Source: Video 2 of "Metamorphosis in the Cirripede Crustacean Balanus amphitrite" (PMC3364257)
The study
The authors follow laboratory-reared cyprids (the settling larval stage) of the acorn barnacle Balanus amphitrite one by one after they settle, film them by digital video microscopy, and describe their morphology up to the juvenile barnacle. They divide this period into six descriptive phases.

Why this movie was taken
It is the dorsal-view record of the first two phases, "cemented cyprid" and "early metamorphosis". It follows one recently cemented animal, untreated, in a Petri dish of 0.45 µm filtered seawater at room temperature, on an inverted light microscope with a digital camera. There is no stain or fluorescent marker; the image is ordinary light microscopy. Single panel, opening with a title card. The videos were edited, so cuts or changes of speed are possible. Frame interval, total real time and scale are not stated, and no clock or scale bar is visible in the frames supplied. Many frames are repeats.

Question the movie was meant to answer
What can be seen from above, in body movement, outline and internal appearance, in a cyprid during the period after it cements itself to a surface?

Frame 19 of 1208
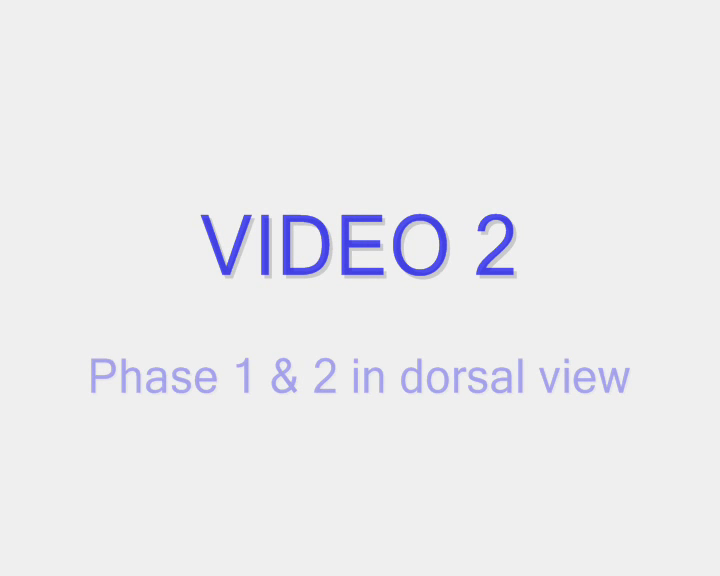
The animal to be filmed is a cyprid of the acorn barnacle *Balanus amphitrite*, the non-feeding last larva, whose one task is to choose a site and turn into a sessile adult. From other work, a bivalved carapace encloses its body. Paired antennules at the front explore the surface, and six pairs of thoracic limbs at the rear drive swimming. Compound eyes and a simple naupliar eye sense light, and lipid-filled oil cells, with stored protein, fuel settlement and metamorphosis. Once it commits, paired cement glands secrete through the antennules a protein-rich adhesive that hardens around the attachment discs, so the choice cannot be undone. The epidermis then separates from the larval cuticle and tissues are remodelled beneath it, until the animal moults out of the carapace as a juvenile.

This recording asks how much of the first two phases, cemented cyprid and early metamorphosis, shows from above in an untreated animal: body movement, outline, and the eyes and inner tissues seen through the carapace. Without stain, contrast will come from pigment and from tissue density and refraction.

The larva is not yet in view; this frame is only the title card. That it has recently cemented comes from the study description, so its state cannot yet be judged.

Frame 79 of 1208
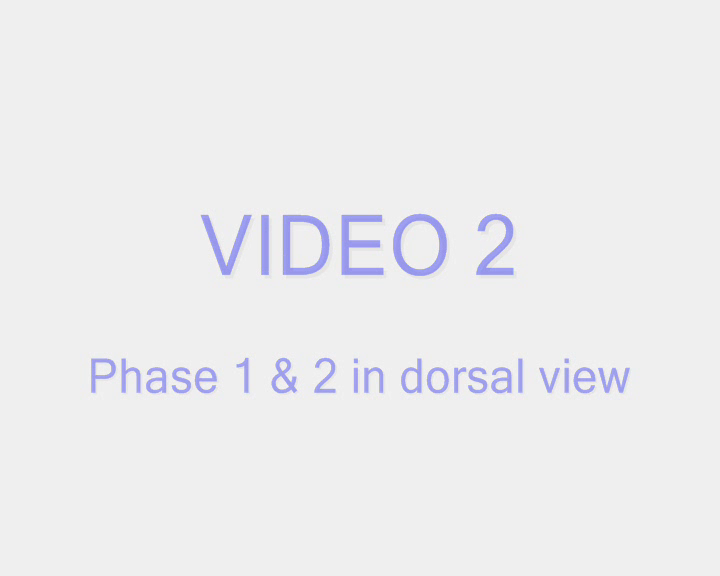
The cyprid has still not come into view: only the title card appears over this interval, and it is now fading out, so nothing can yet be said about the animal's movement, outline or internal tissues. These frames also carry no information about how long the larva has been cemented, because the title belongs to the edited video and not to the recording.

When the larva appears, the first thing to establish is its baseline: whether the body and thoracic limbs still move inside the carapace, and where the compound eyes and oil cells lie. Later changes can be read only against that starting state.

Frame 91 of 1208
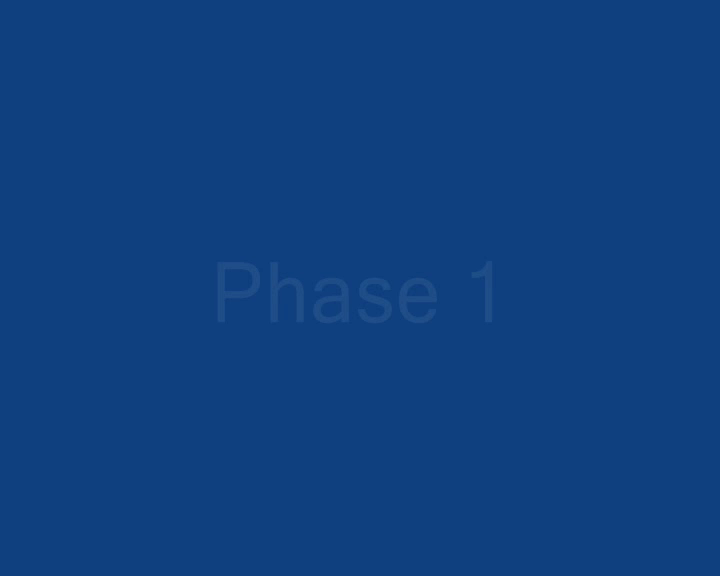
The larva itself is still out of view, but a "Phase 1" card now tells us that the footage to come shows it as a cemented cyprid, the first of the authors' six phases. The stage is therefore the authors' assignment, not something these frames let us judge.

In this phase the animal should still be a cyprid in outward form, fixed by its antennules but inside an intact carapace. From other work on barnacles, the early changes after cementation are largely internal, with the epidermis beginning to loosen from the larval cuticle while muscles and limbs can still work. From above, then, the outline will probably change little at first, and movement of the body within the carapace or shifts in the eyes and inner tissues would be the more telling signs that metamorphosis is under way.

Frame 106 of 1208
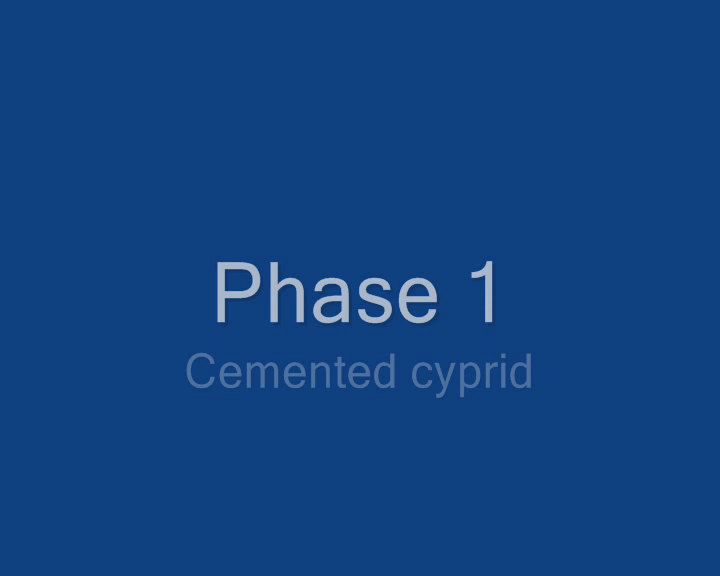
The cyprid is still not in view, but the card now names Phase 1 as "Cemented cyprid", so the movie itself confirms what we had only from the study description: the authors regard this larva as already permanently attached. How long ago it cemented, and whether it is moving, remain unknown.

The name matters for reading what follows. From other work, an exploring cyprid holds on with a temporary antennular secretion and can step away, whereas cement fixes both attachment discs in place. Any movement we see in this phase should therefore be the body working against a fixed anchor, probably through antennular and trunk muscles, rather than the larva searching for a site. If the animal instead changes position on the surface, that would count against complete cementation.

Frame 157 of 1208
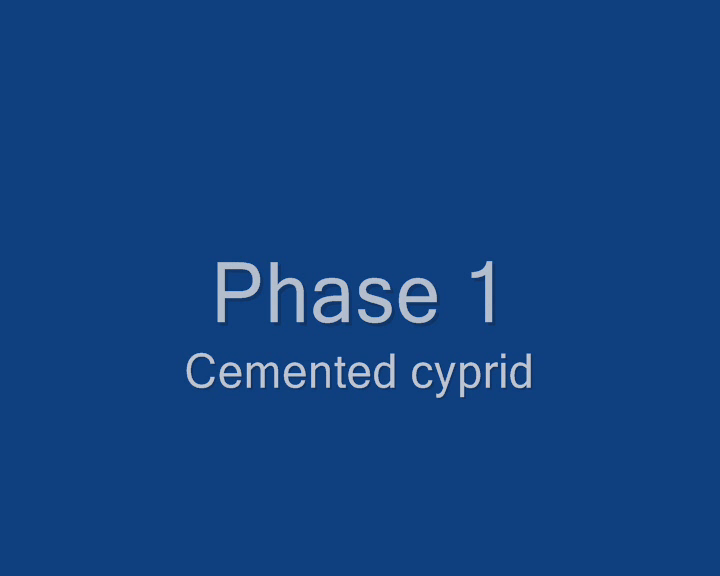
The cemented cyprid is still out of view: only its phase card is shown over this interval, and that card is now fading, so these frames say nothing about the larva's movement, outline or inner tissues. Nor can the card's duration be read as time since cementation.

One limit of the dorsal view is worth noting before the animal appears. The antennules and the cement lie beneath the front of the body, so the bond itself will probably be hidden by the carapace, and attachment will have to be judged from whether the front end stays in place while the rest of the body moves. Stillness alone would not prove it, because a resting larva that is only temporarily attached could look the same.

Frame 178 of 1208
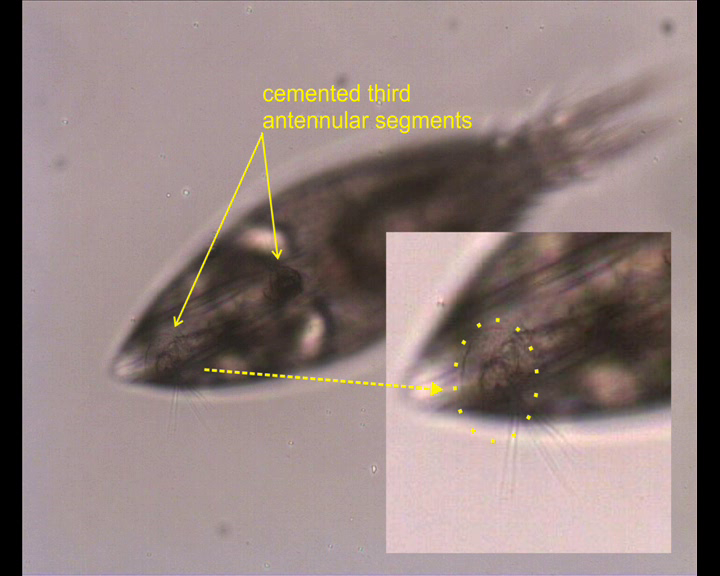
The cyprid comes into view, apparently held by both antennules. The authors label two cemented third segments, the ones bearing the attachment discs: one lies near the front tip, the other farther back between a pair of bright, dark-edged bodies. That spacing suggests the antennules were fixed in a stride-like stance, though cementation is the authors' identification, since adhesive itself cannot be distinguished here. My earlier guess that the carapace would hide the attachment site was too pessimistic: both segments show through the body.

Fine setae project past the carapace beside the front segment, probably from the small sensory fourth segment. The paired bodies pass light freely, so they are more likely cement glands or clusters of oil cells than the pigmented compound eyes, which are not distinct at this focus. Setose appendages, probably thoracic limbs and caudal rami, extend from the rear, so the larva still has its swimming equipment and a streamlined, intact-looking carapace. This is our baseline; one view cannot show whether the limbs are beating.

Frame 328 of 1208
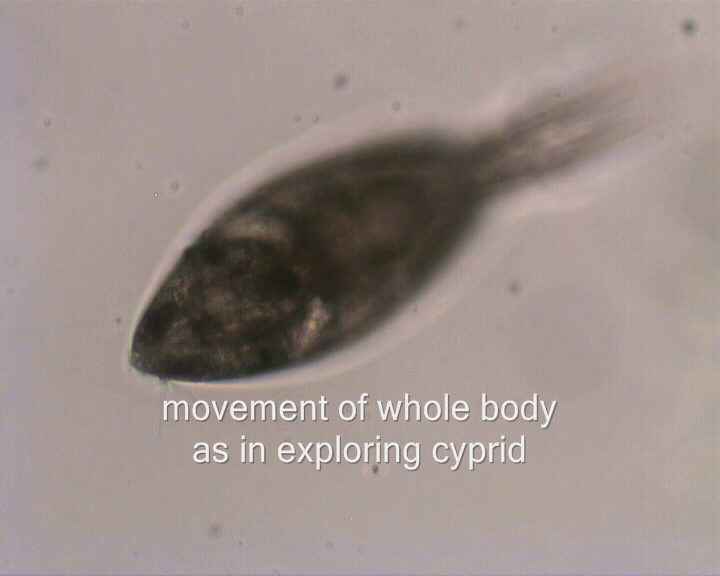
The cyprid is shifting its whole body over antennules that stay fixed, which supports the earlier expectation that a cemented larva moves against its anchor. Compared with the annotated view, the carapace tip has drawn back toward the protruding setae, yet those setae and the darker second attachment site have hardly moved relative to debris on the dish. The body also looks shorter and its rear has blurred while that debris stays sharp, so the animal has probably tilted, lifting its rear. The later blurring and reappearance of surface texture are mostly refocusing, since the debris changes focus too.

The authors liken this to an exploring cyprid's movement. Probably the antennular and trunk muscles still work as they did during searching, but cement now turns stepping into rocking in place. The carapace still looks intact and the limbs stay extended behind; these samples cannot show their beating or the movement's rhythm.

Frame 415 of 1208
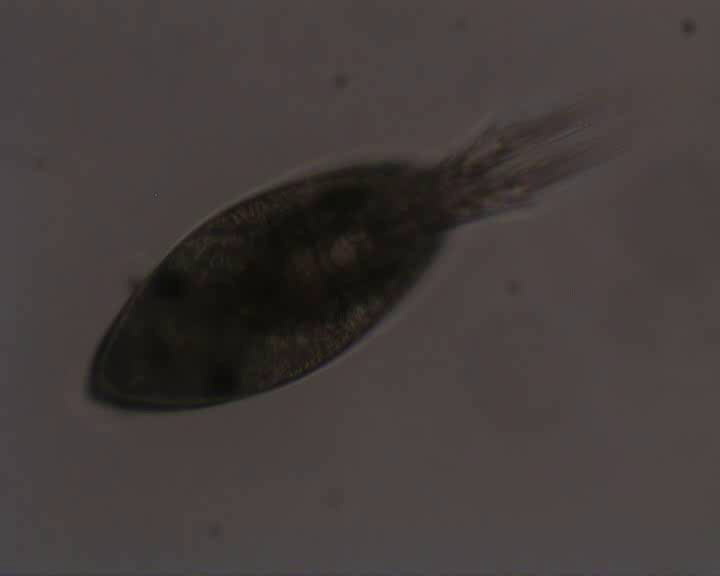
The cemented cyprid makes a full pitching pulse over its anchor, so its antennular and trunk muscles probably still work as in searching. After holding nearly still, the body seems to level: the rear extends and the limbs sharpen, so the carapace looks about a fifth longer at unchanged width, and it then shortens to its starting length as it tilts again. During the pulse the whole field slides by about a tenth of body length, carrying a blurred particle on the dish by the same amount as the animal. Relative to that particle the larva ends where it began, as expected of a held animal, although the attachment sites themselves are now out of focus.

Focus has moved up through the body, and two dark spots now stand out near the side margins, moving with the carapace. These are probably the pigmented compound eyes, with the bright paired bodies just behind them. A thin dark arc crosses the rear half only while the body is tilted. The eyes, carapace and limbs remain in place, with no visible sign of metamorphosis. The final darkening is the clip fading out.

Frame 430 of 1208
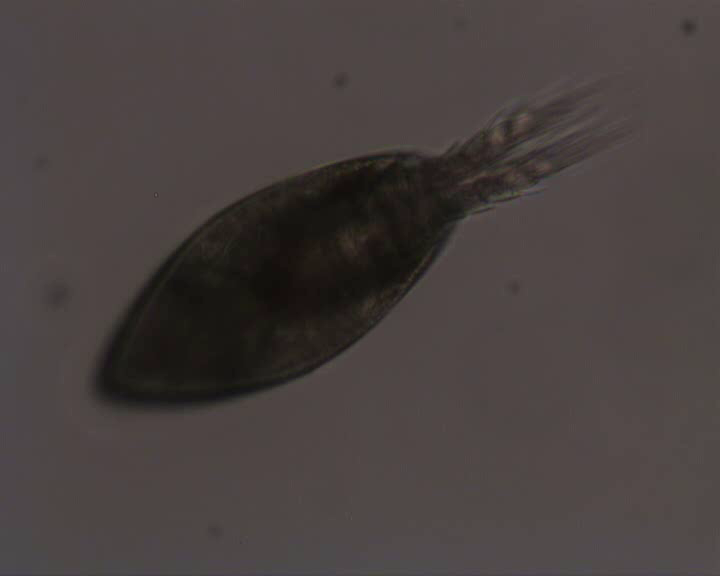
The cyprid has hardly changed pose, but this interval joins two clips across a fade to black, so an unknown time separates them and they cannot be read as one continuous movement. A blurred particle on the dish keeps its place, which suggests that the field is the same and that the animal is still attached there. Against it, the carapace has shifted slightly toward the rear and its front margin has become blurred, while the limbs are sharper. The particle is also fainter and more blurred, so a change of focus may account for part of this and a small change in pitch need not be assumed.

The limbs remain extended in two bundles, and their jointed bases and setae are now clearer, so the larval swimming apparatus looks intact. Faint cross-bands in the rear trunk may be thoracic segments or their muscles. The eye spots are now hard to make out, but so is the whole front, so this is probably the tilt or focus and not evidence of eye loss. Metamorphosis is not yet visible.

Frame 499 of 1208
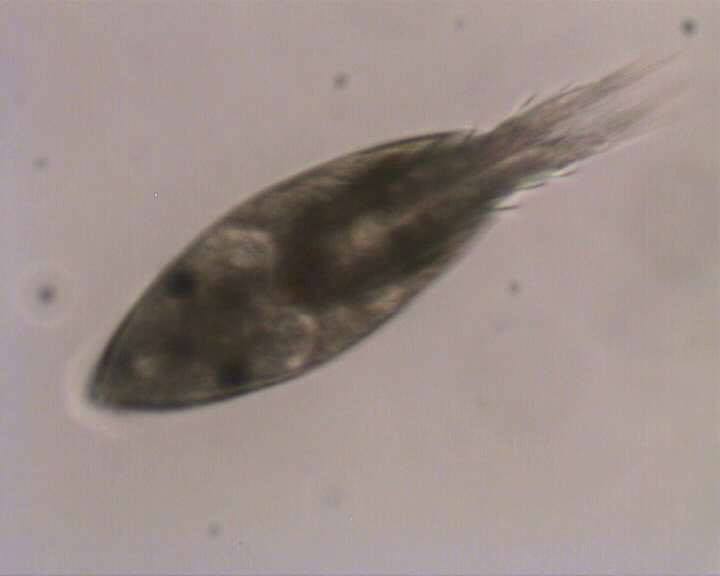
The cemented cyprid pitches over its anchor again, in a pulse. Its pose barely changes at first, then the carapace quickly lengthens by about a sixth and brings its front tip into view; it then partly draws back, ending longer than it began. Its width stays the same, and a blurred particle on the dish holds its position, so the larva is probably levelling and tilting on fixed antennules, powered by antennular and trunk muscles. A slight focus change adds to this, but cannot move both ends of the body.

The compound eyes return as two dark spots, supporting the view that their earlier dimming was not loss. The paired bright bodies behind them also sharpen. Two smaller brown spots appear in the midbody only near the levelled pose; they may be an attachment site seen through the body or internal pigment. The trunk alternates between cross-bands and lengthwise streaks as it levels, and repeats them in reverse order as it tilts back, so most of this is probably different depths passing through focus, although a limb movement could be hidden in it. The carapace and limbs remain in place, so the animal still looks like a cyprid.

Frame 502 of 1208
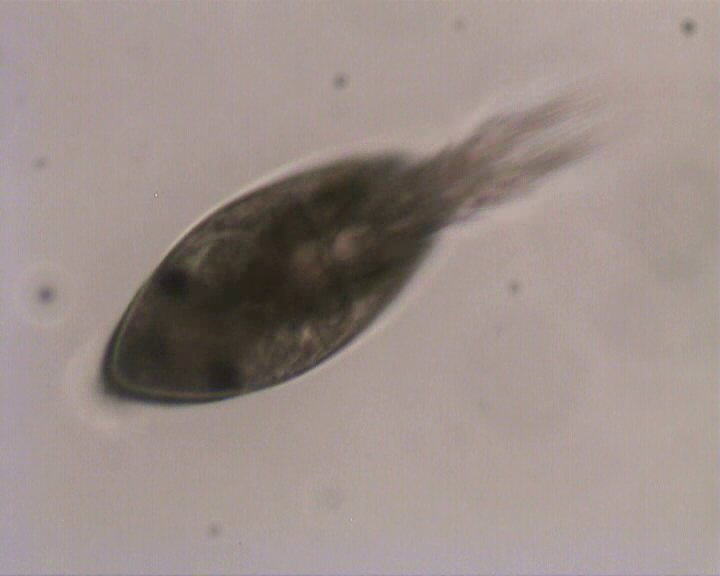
The cemented cyprid abruptly swings back into its tilted pose, reversing the levelling of the last interval. Within two or three frames its rear carapace edge and limbs move forward by about an eighth of carapace length, while the front margin draws back much less and becomes blunt and rounded. The compound eyes barely shift and keep the same spacing. A stiff carapace should not shorten like this, and uniform contraction is hard to reconcile with the unchanged eye spacing and body width, so the body has probably pitched about a pivot near the eyes, above the antennules. The rear blurs while the eyes stay distinct, which fits its leaving the focal plane.

Antennular muscles, perhaps helped by trunk muscles, probably drive this; the true speed is unknown because the clip may be edited. The limbs stay bundled and extended, so a swimming kick is not evident. The paired bright bodies fade as their depth changes, which is no evidence of tissue breakdown.

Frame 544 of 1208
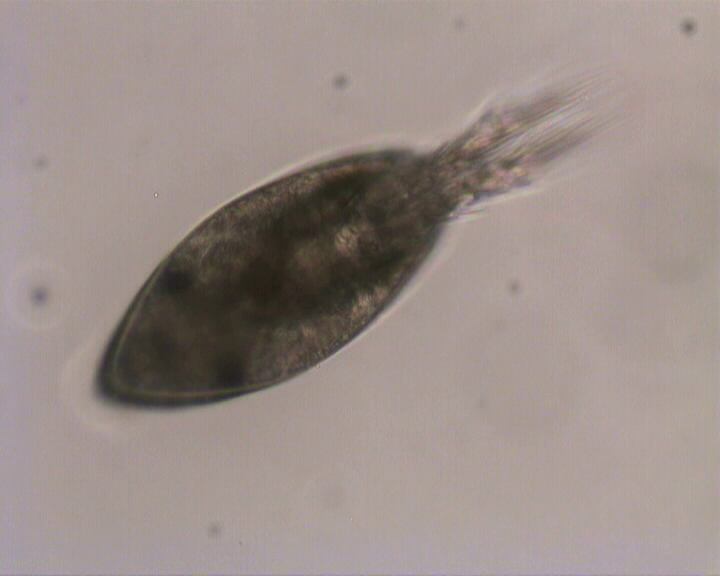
The cemented cyprid first tilts slightly further, then partly levels again and holds that pose. Its rear carapace margin draws a little farther forward, begins to return, and then moves back more abruptly while the front tip advances slightly. The compound eyes hardly move, which supports a pivot near the front, above the antennules, with antennular and perhaps trunk muscles alternately tipping the body and relaxing. The steady remainder suggests that bouts of movement are separated by pauses, though edited timing prevents measuring them.

A thin, dark arc crosses the rear half of the body only in the strongly tilted pose. It is probably a fold or internal edge brought into view by pitch, not new tissue. As the rear returns toward the focal plane, the limbs' jointed bases and setae sharpen and the pale midbody patch looks granular, possibly from oil cells or gut contents. The limbs stay extended without a visible stroke, and the eyes and carapace remain in place, so metamorphosis is still not evident.

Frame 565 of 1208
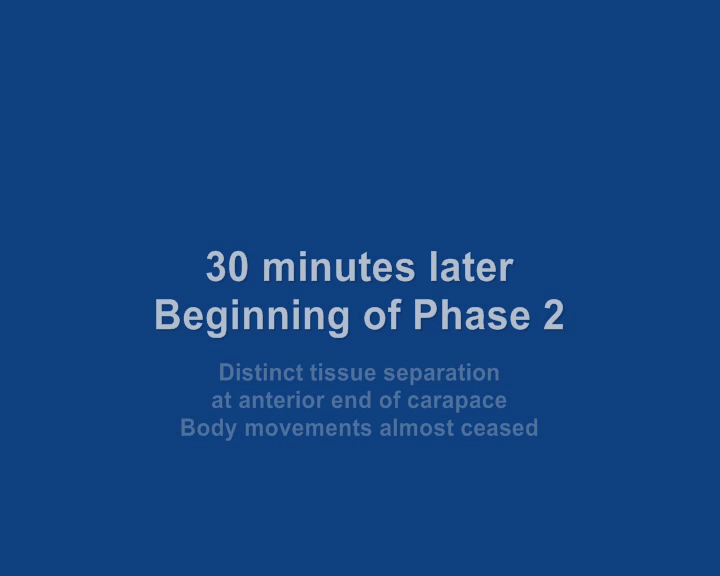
The cyprid is out of view, but the authors' card says it entered Phase 2 30 minutes later, with distinct tissue separation at the front of the carapace and body movements almost ceased. This is the first real time given, presumably counted from the last clip, so the switch from vigorous pitching to near stillness would take half an hour or less.

The two signs may be linked. In arthropod moulting generally, the epidermis detaches from the old cuticle (apolysis), and muscles can lose their grip on the shell and limbs they moved. Here the antennular and trunk muscles may be uncoupling or breaking down, though reduced nervous drive could also quiet them.

When the larva returns, a clear gap between tissue and carapace at the front would support separation. The last view already had a thin pale line inside the front margin, but that may be only the tilted carapace edge, so a real gap should be wider and persist when the body is level.

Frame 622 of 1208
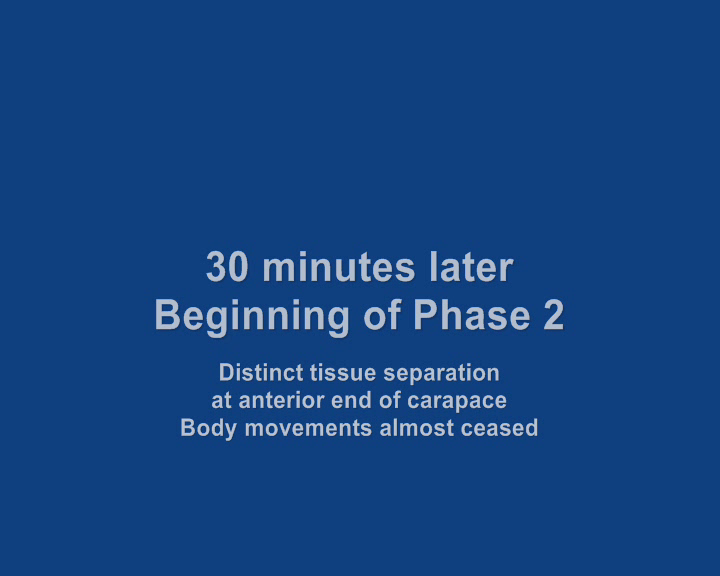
The cyprid remains out of view while the Phase 2 card finishes appearing and begins to fade, so this interval adds no evidence of tissue separation or stillness; both are still the authors' description.

The wording does sharpen what to look for. Movements that have "almost" ceased imply that some muscle still works, so complete breakdown or detachment of the body muscles is unlikely this early; a partial loss of their grip on the old cuticle, or weaker nervous drive, would fit better. Separation named only at the front suggests that the epidermis may withdraw there first, where the compound eyes and antennules lie, with the rest following later. When the animal returns, tissue shifting inside a motionless carapace would point to uncoupling from the shell, whereas carapace and tissue rocking together would mean that the antennular muscles can still move the whole body.

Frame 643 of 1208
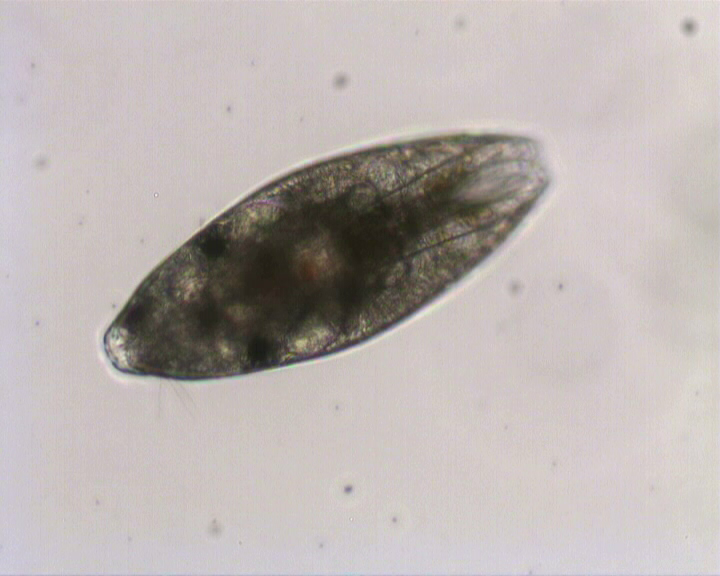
The cyprid returns with its front tissue apparently drawn back from the carapace, as expected if the epidermis is detaching from the larval cuticle (apolysis). A clear cap now fills the front tip, with the darker tissue ending behind it. It is broader than the earlier pale line and present in a long, seemingly level pose, so tilt is a less likely explanation.

The limbs no longer trail behind: a pale, streaked bundle, probably their setae, lies inside the rear of the carapace between two thin dark lines that may be thoracic or mantle edges. The trunk has probably pulled the limbs in, a posture that needs no tissue breakdown. Setae still project beside the front, the compound eyes remain as two dark spots, and the paired bright bodies still lie behind them, so larval organs persist while separation begins. A reddish midbody spot may be internal pigment. One view cannot show whether movement has nearly ceased.

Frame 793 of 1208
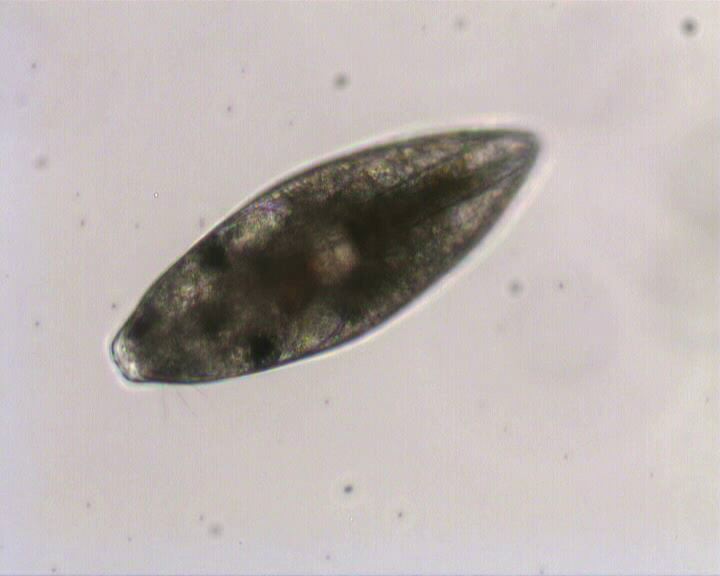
The cyprid is closing the rear of its carapace while its front tissue stays separated. The authors label the posterior mantle opening here, so the two thin dark lines I left undecided are probably its margins. They begin apart, framing the pale limb setae; by the annotated view the gap has narrowed and the setae have dimmed, and by the end the lines have converged, the blunt rear is pointed and the body is about 5% narrower. The carapace adductor muscle may be drawing the valves together as the limbs withdraw, though a slight roll or focus change could exaggerate this.

The body also swings by a few degrees, first slightly one way and then back past its starting angle, so movement is much reduced from Phase 1 but has not stopped. The front tip shifts only by a few percent of body length against debris on the dish. The labels confirm the compound eyes and front separation, and add the nauplius eye, a smaller dark spot near the midline ahead of them. The clear cap persists, with no convincing growth. The pale midbody patch moves rearward relative to the eyes, so tissue may be moving inside, but tilt could also produce that.

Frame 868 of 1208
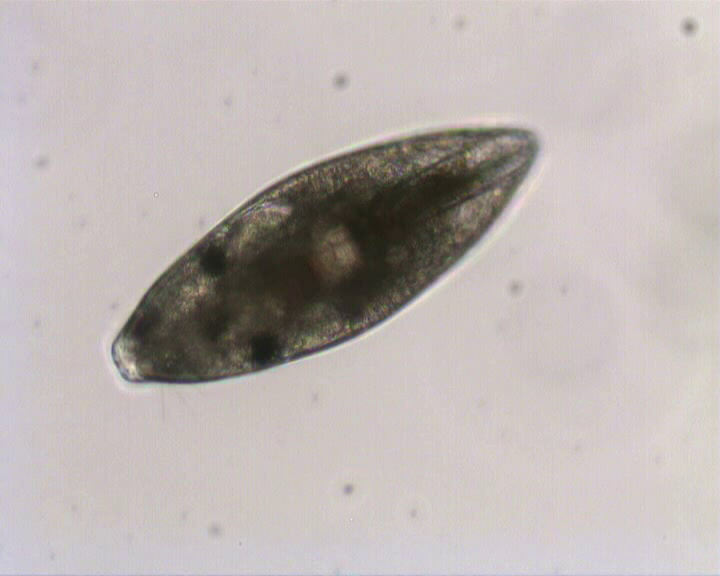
The cyprid is now almost motionless, which supports the authors' description that body movements have nearly ceased. The front tip, compound eyes and pointed rear keep their positions, with none of the whole-body pitching of Phase 1. The rear mantle margins stay close together, so the closure seen earlier is a held posture, maintained perhaps by the carapace adductor muscle or by the retracted trunk. The front cap stays clear but does not visibly widen, so tissue separation does not measurably advance over this stretch.

Inside, small adjustments continue. Dark lines become clearer across the pale midbody patch, and a faint round body, possibly an oil cell, appears behind it. Late on, one side margin draws in slightly, which could be a small roll or valve movement. Surface texture sharpens as fine debris fades, so a focus shift may account for part of this. The rearward movement of the patch noted earlier does not continue, which favours a brief posture change over sustained tissue flow.

